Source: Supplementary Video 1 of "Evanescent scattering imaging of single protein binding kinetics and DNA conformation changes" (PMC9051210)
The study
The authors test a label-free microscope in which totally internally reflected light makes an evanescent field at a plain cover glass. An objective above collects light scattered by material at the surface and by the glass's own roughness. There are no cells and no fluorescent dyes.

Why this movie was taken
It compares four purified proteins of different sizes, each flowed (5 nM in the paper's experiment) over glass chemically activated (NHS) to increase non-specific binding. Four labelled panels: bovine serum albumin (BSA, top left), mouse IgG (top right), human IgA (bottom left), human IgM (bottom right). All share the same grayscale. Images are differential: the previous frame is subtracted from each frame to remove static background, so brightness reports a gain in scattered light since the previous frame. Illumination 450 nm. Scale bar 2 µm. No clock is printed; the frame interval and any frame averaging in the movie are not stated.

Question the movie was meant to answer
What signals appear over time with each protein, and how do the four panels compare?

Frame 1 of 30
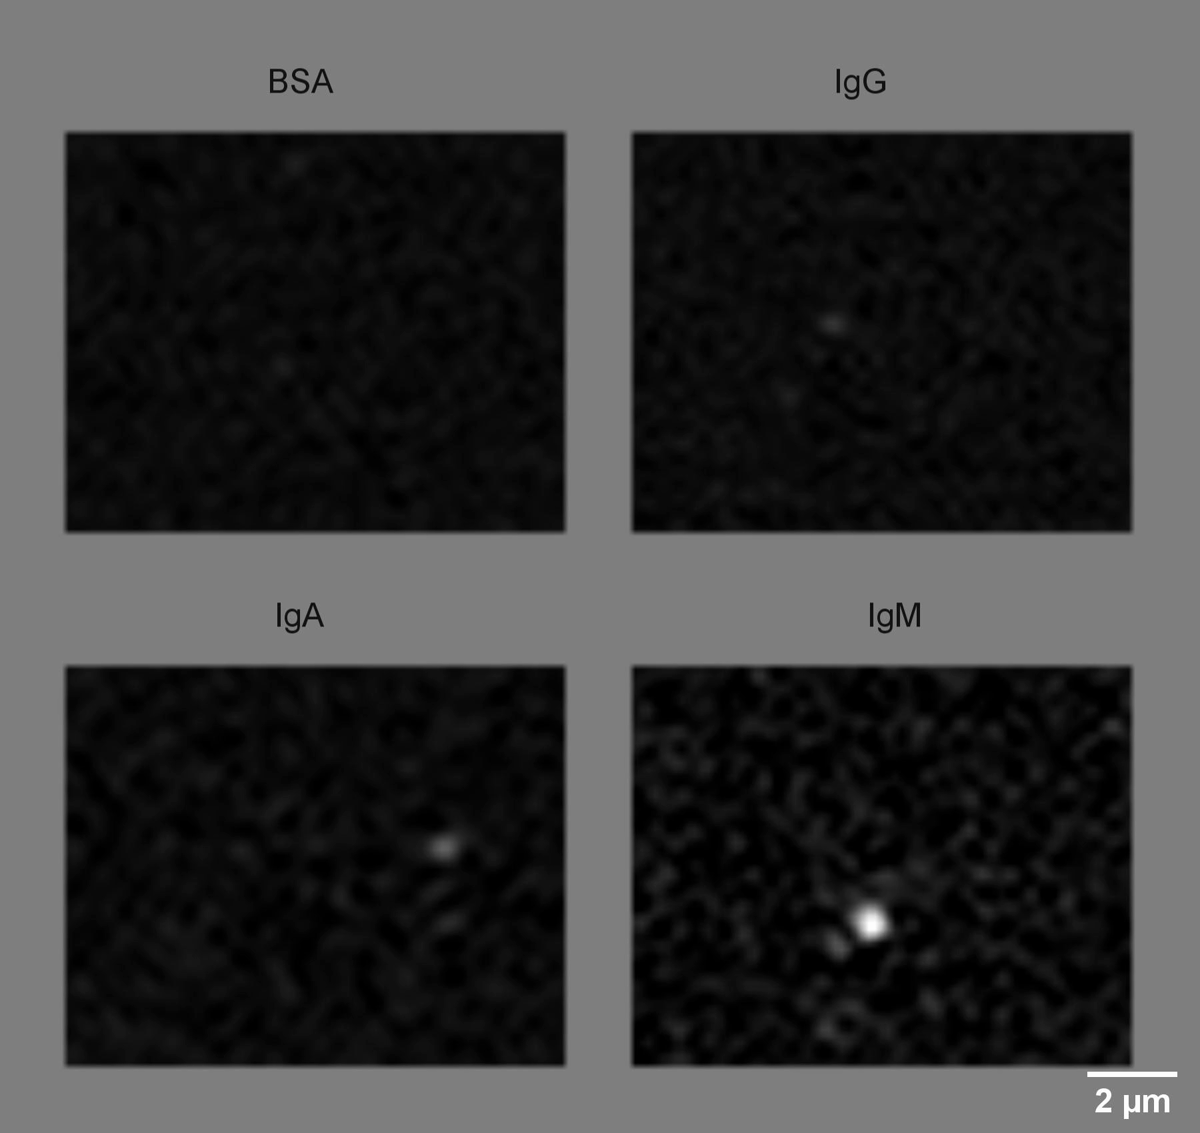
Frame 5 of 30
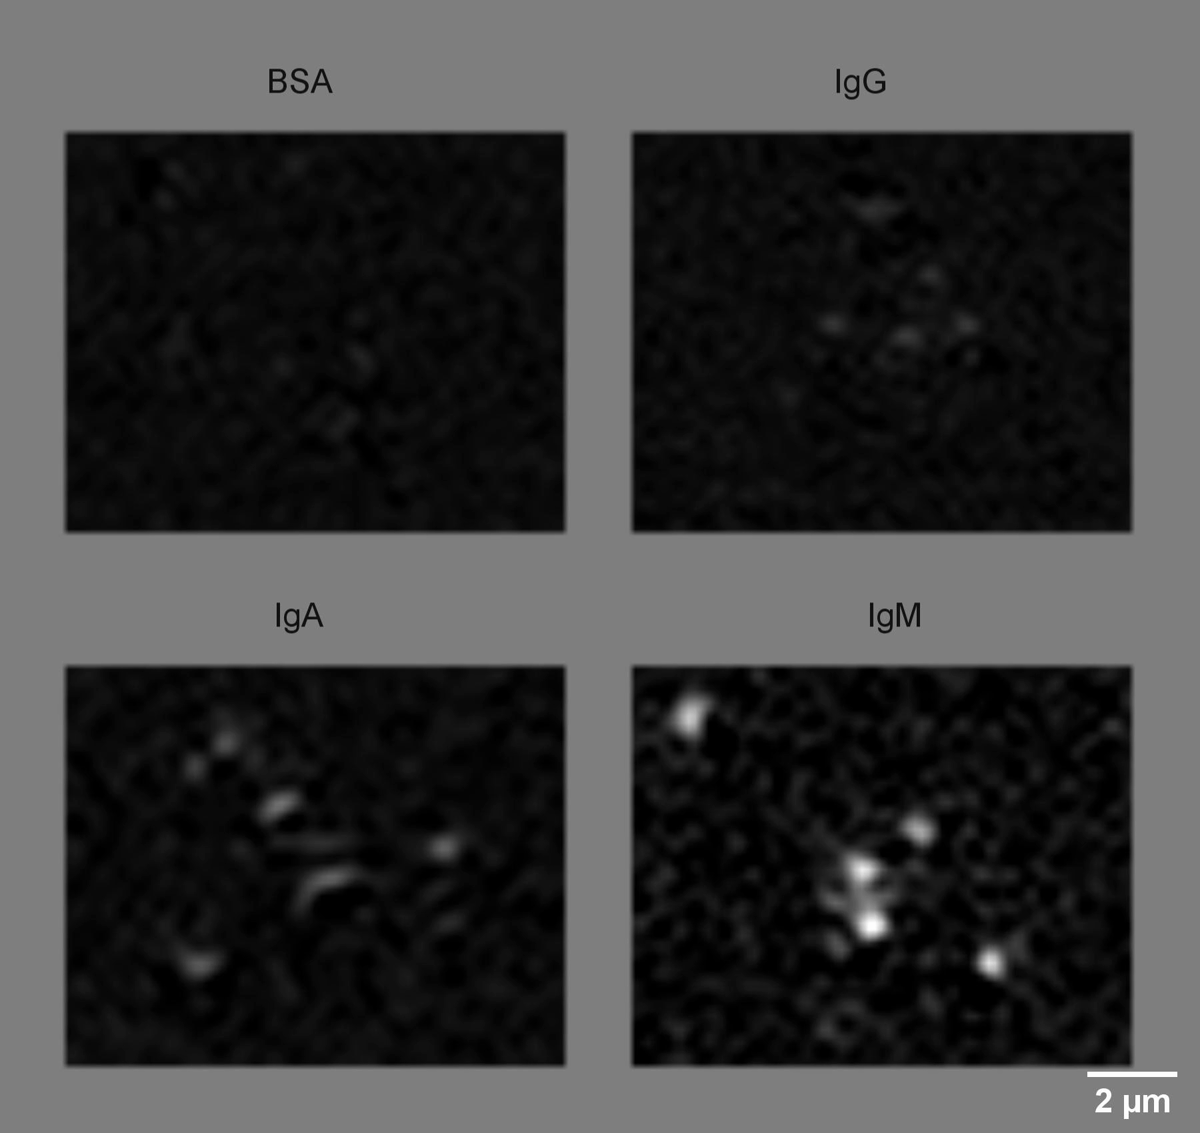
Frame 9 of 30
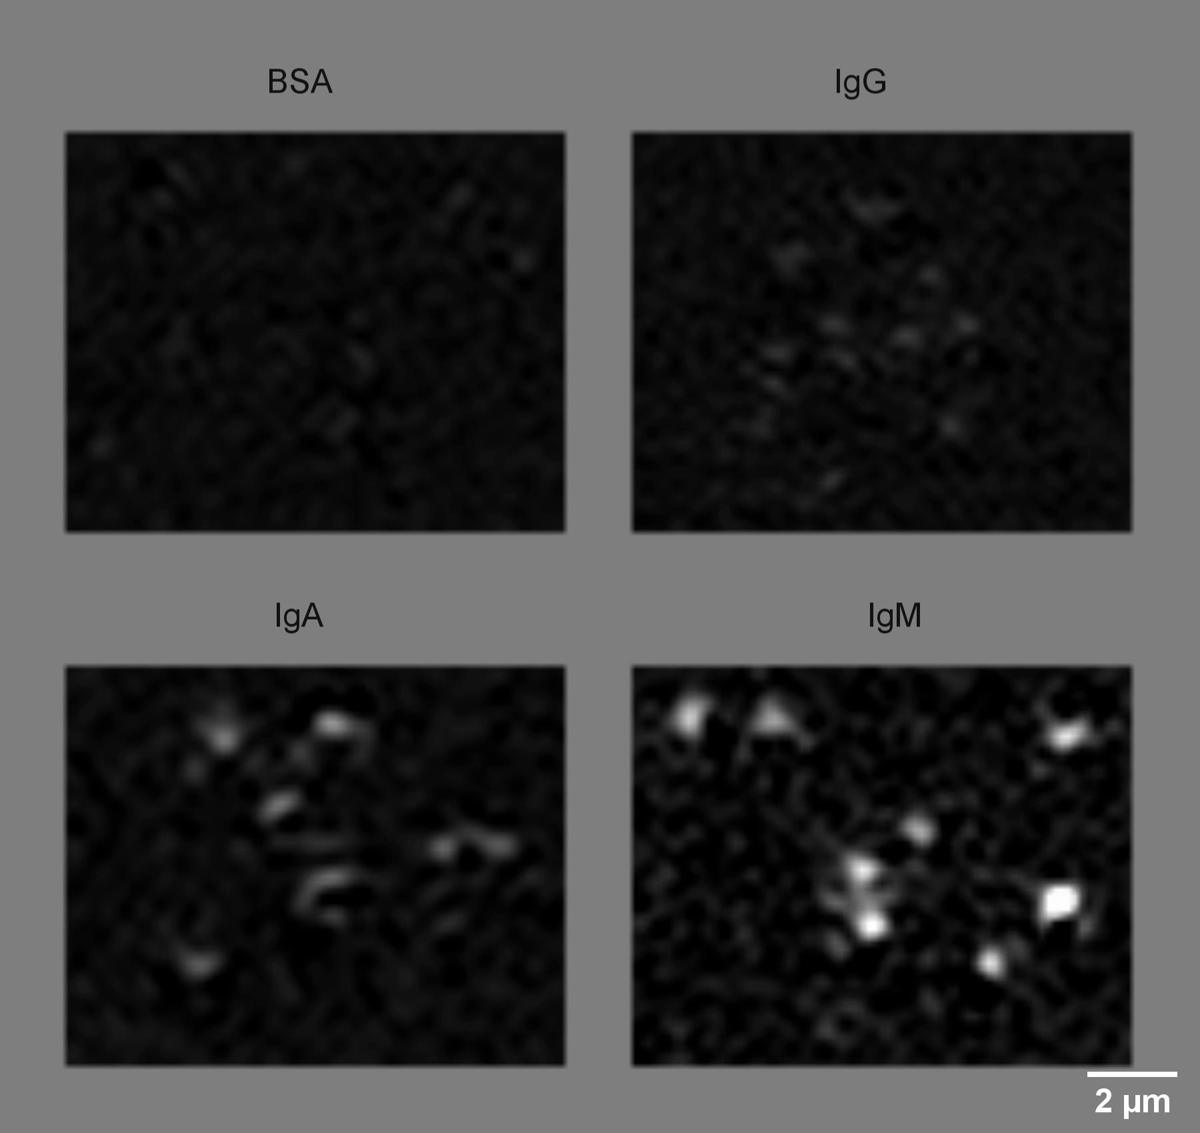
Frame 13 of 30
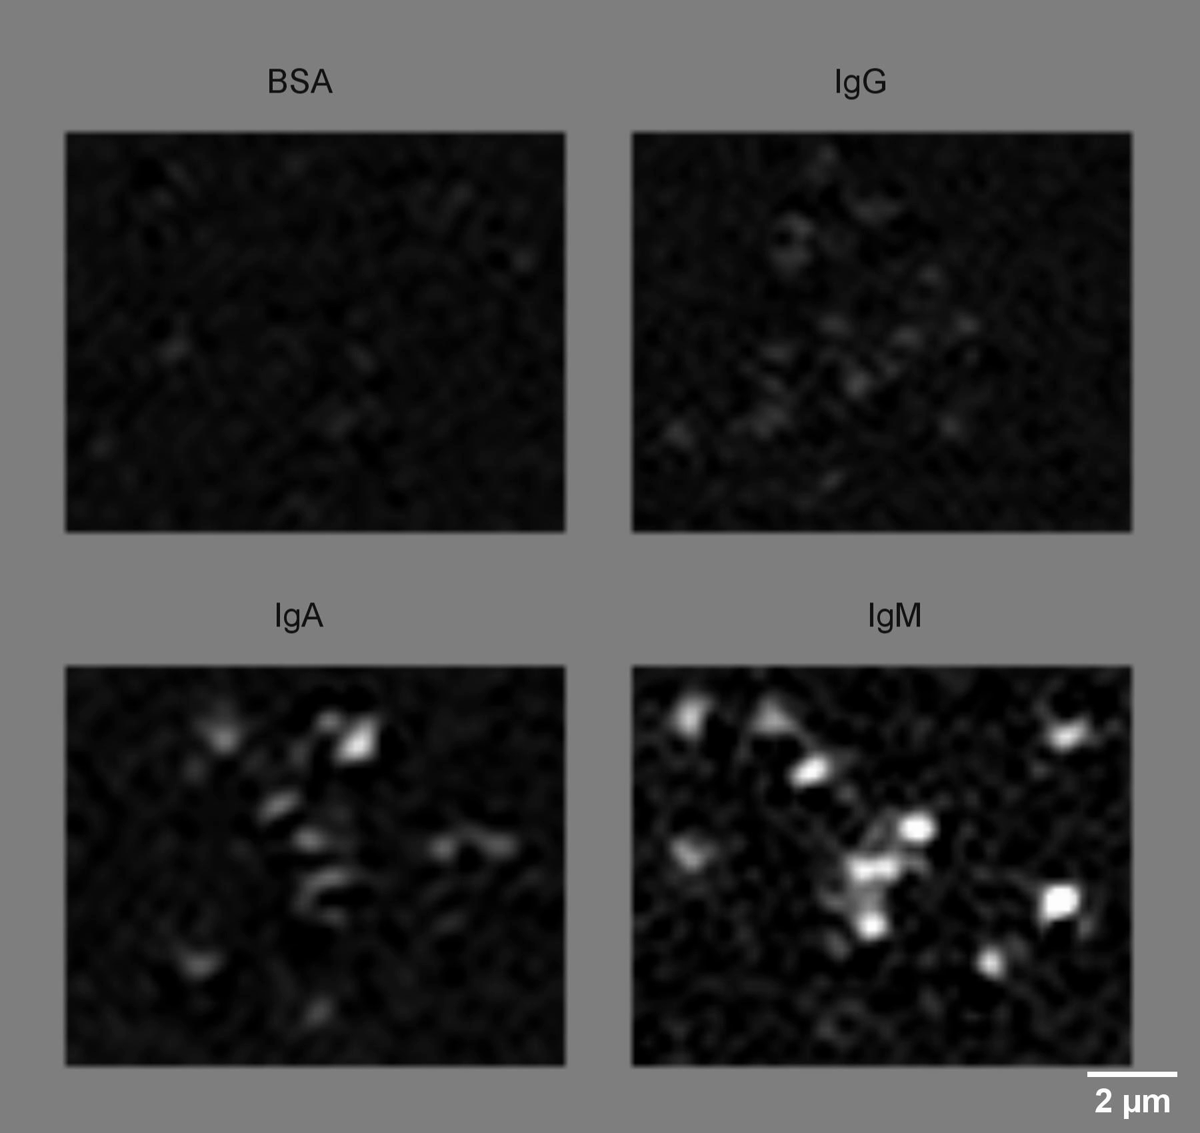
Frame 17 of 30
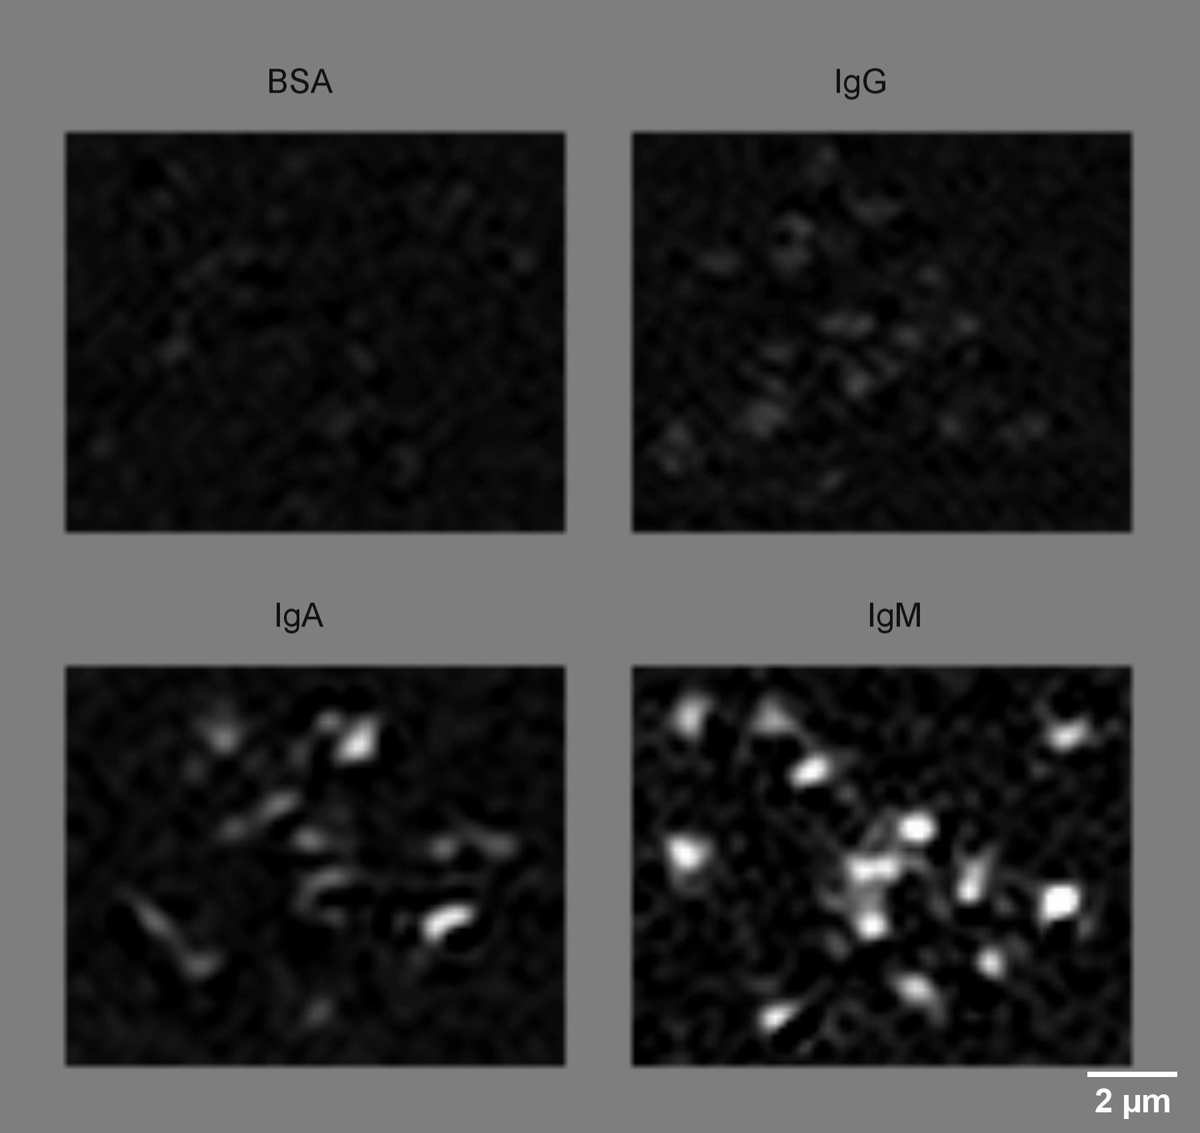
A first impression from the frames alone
BSA gains recur at a few sites more often than random landing predicts. The notes count nine pairs of BSA gains within 0.25 µm where about one is expected, and one site stands clear of background by frame 29 after at least four similar small gains. The heavier proteins show much less of this. The weakest protein may be counted only where glass scatter reinforces it, so the visible surface would be a sparse set of favourable spots. A flickering glass spot scored as arrivals, or a reactive patch of coating, would also fit.

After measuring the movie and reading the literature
Faint protein signals return to one spot
In a movie of single albumin molecules landing on glass, 31 faint gains fall on only 25 spots, one of them hit four times, which is more than chance gives; the movie cannot show whether these are new arrivals, one molecule blinking, a sticky patch or a fluctuating speck of glass, and one further apparent repeat is probably the same event added twice.

What cannot be tested comes first: the movie set has no buffer-only run, no raw scatter image of the BSA field and no full list of the 792 counted events. The cause of the recurrence is therefore open.

Albumin is the smallest of the four proteins and sits near the detection limit. If its faint landings keep returning to the same spots, its counts may not be independent arrivals. Each panel proves to be a growing composite: about one window of differential signal is added per step. The frame-29 bright spot is a sum of gains, the last of ordinary size.

Recovering the windows gives 32 BSA events. One pair, f13/f23, shares its surrounding noise as well as its peak, so it is probably one event added twice. The remaining 31 gains fall on 25 sites, with nine pairs within 0.25 µm where 0.9 is expected, even when the broad spread is preserved. The observation is confirmed but narrow: six pairs come from one site hit four times, and the rest is marginal (3 against 0.67, p=0.03). The contrast with heavier proteins is only suggestive. Their pair counts at 0.25 µm match chance, yet IgG has a triple site (p=0.04), and IgM saturates.

A control weakens any account based on small size. In Video 2, transient thyroglobulin signals, from a far larger protein, also return mainly to one site (15 pairs against 1.9).

My best reading, inferred at about 50%, is that a few persistent spots were scored repeatedly: a loosely held molecule or a flickering spot of glass. The four gains carry unrelated surrounding noise, so they are separate frames. One gain was undone: frame 24 added 4.5 SD where frame 26 lost 4.7 SD. That place is 0.7 µm from the four-hit site, and no loss was seen at the repeat sites themselves, although few windows cover them. BSA spots also carry negative side lobes.

Favourable glass scatter is possible, since raw scatter is patchy, but 22 of 31 gains do not repeat and the authors' theory predicts visibility independent of local background. A reactive patch is possible; the paper names uneven active groups. Spatially fixed noise is weakly present in Video 2 and not ruled out.

The source figures viewed plot BSA intensity and broad position effects, not recurrence. The nearest outside paper opened, PMC9998267, already warns of false positives from residual background. This is a caution about counting near threshold in one field, not new biology.

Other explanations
1) Selective visibility at favourable glass spots (the first reader's leading idea), about 15%. For: the signal contains 2|Eb||Es|cos(theta); raw glass scatter is visibly patchy (Supp Fig 3); BSA is near threshold. Against: 22 of 31 gains do not repeat and one site gives 6 of 9 pairs; a 660 kDa protein, Tg, also recurs, so small size is not needed; the authors' theory gives signal-to-noise independent of |Eb|, though they withdrew a claim that the signal is independent of background. Decisive test, static scatter map of this field: not available.

2) Reactive coating patch, about 15%. For: the paper names possibly non-uniform carboxyl groups; the review file blames modification efficiency for an earlier restricted BSA area; the IgG triple site (p=0.04). Against: little excess in IgA and IgM. Test, quenched glass: not available.

3) Fixed-in-place noise crossing threshold, about 10%. For: Tg noise amplitude is weakly persistent in space (first/second half r=0.28, null 95th percentile 0.04); six Tg pairs remain when only peaks below 7 SD are used. Against: brightest off-hit peaks do not recur (p=0.26 Tg, 0.40 IgM), but masking removes the very sites of interest, so this is weak; BSA frame 1 has two peaks near 5 SD, the next at 3.0.

4) Movie assembly, recounting or choice of the shown steps out of 792 counts, about 10% for the nine pairs; very likely for f13/f23, which share noise.

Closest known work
PMC9051210 (source, opened): same movie; names non-uniform active groups and uneven illumination and shows repeated hitting of one IgM; does not analyse BSA positions.
PMC9998267 (opened, passages): nearest outside paper. iSCAT of BSA and smaller proteins; says residual speckle-like background may cause false-positive events or mask a true one. Same counting problem, different microscope; passages read do not test recurrence at fixed sites.
PMC9650645 (opened, passages): iSCAT adsorption versus desorption counts for BSA on bare and coated glass; no repeat positions in passages read.
PMC12875028, PMC11342371 (not opened, openings only): event classification and surface crowding in mass photometry.
Left as new: only the measured clustering of BSA gains in this one movie and the near-duplicate event.

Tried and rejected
First Tg/IgM recurrence test in Video 2 rejected: the IgM crop held the scale bar and frames are correlated for several lags. Rerun with masking and every fifth frame found no recurrence, but masking removes recurring sites; rerun unmasked at lag 10 or more with a block-shift null found it in Tg. Video 2 IgA gave 79 pairs vs 21.75, not used: 151 detections include side lobes and simultaneous peaks. f13/f23 exact duplication: residual 2.0 against event RMS 3.7 and far compression noise 0.10, so a near-duplicate sharing most noise, not pixel-identical. Fixed camera defect: BSA sites do not recur in other panels beyond 0-1 events each. Broad gradient: fails under Gaussian and jitter nulls. Search for losses at repeat sites: none found, weak coverage. Video 3 seen only as sample frames; no BSA.

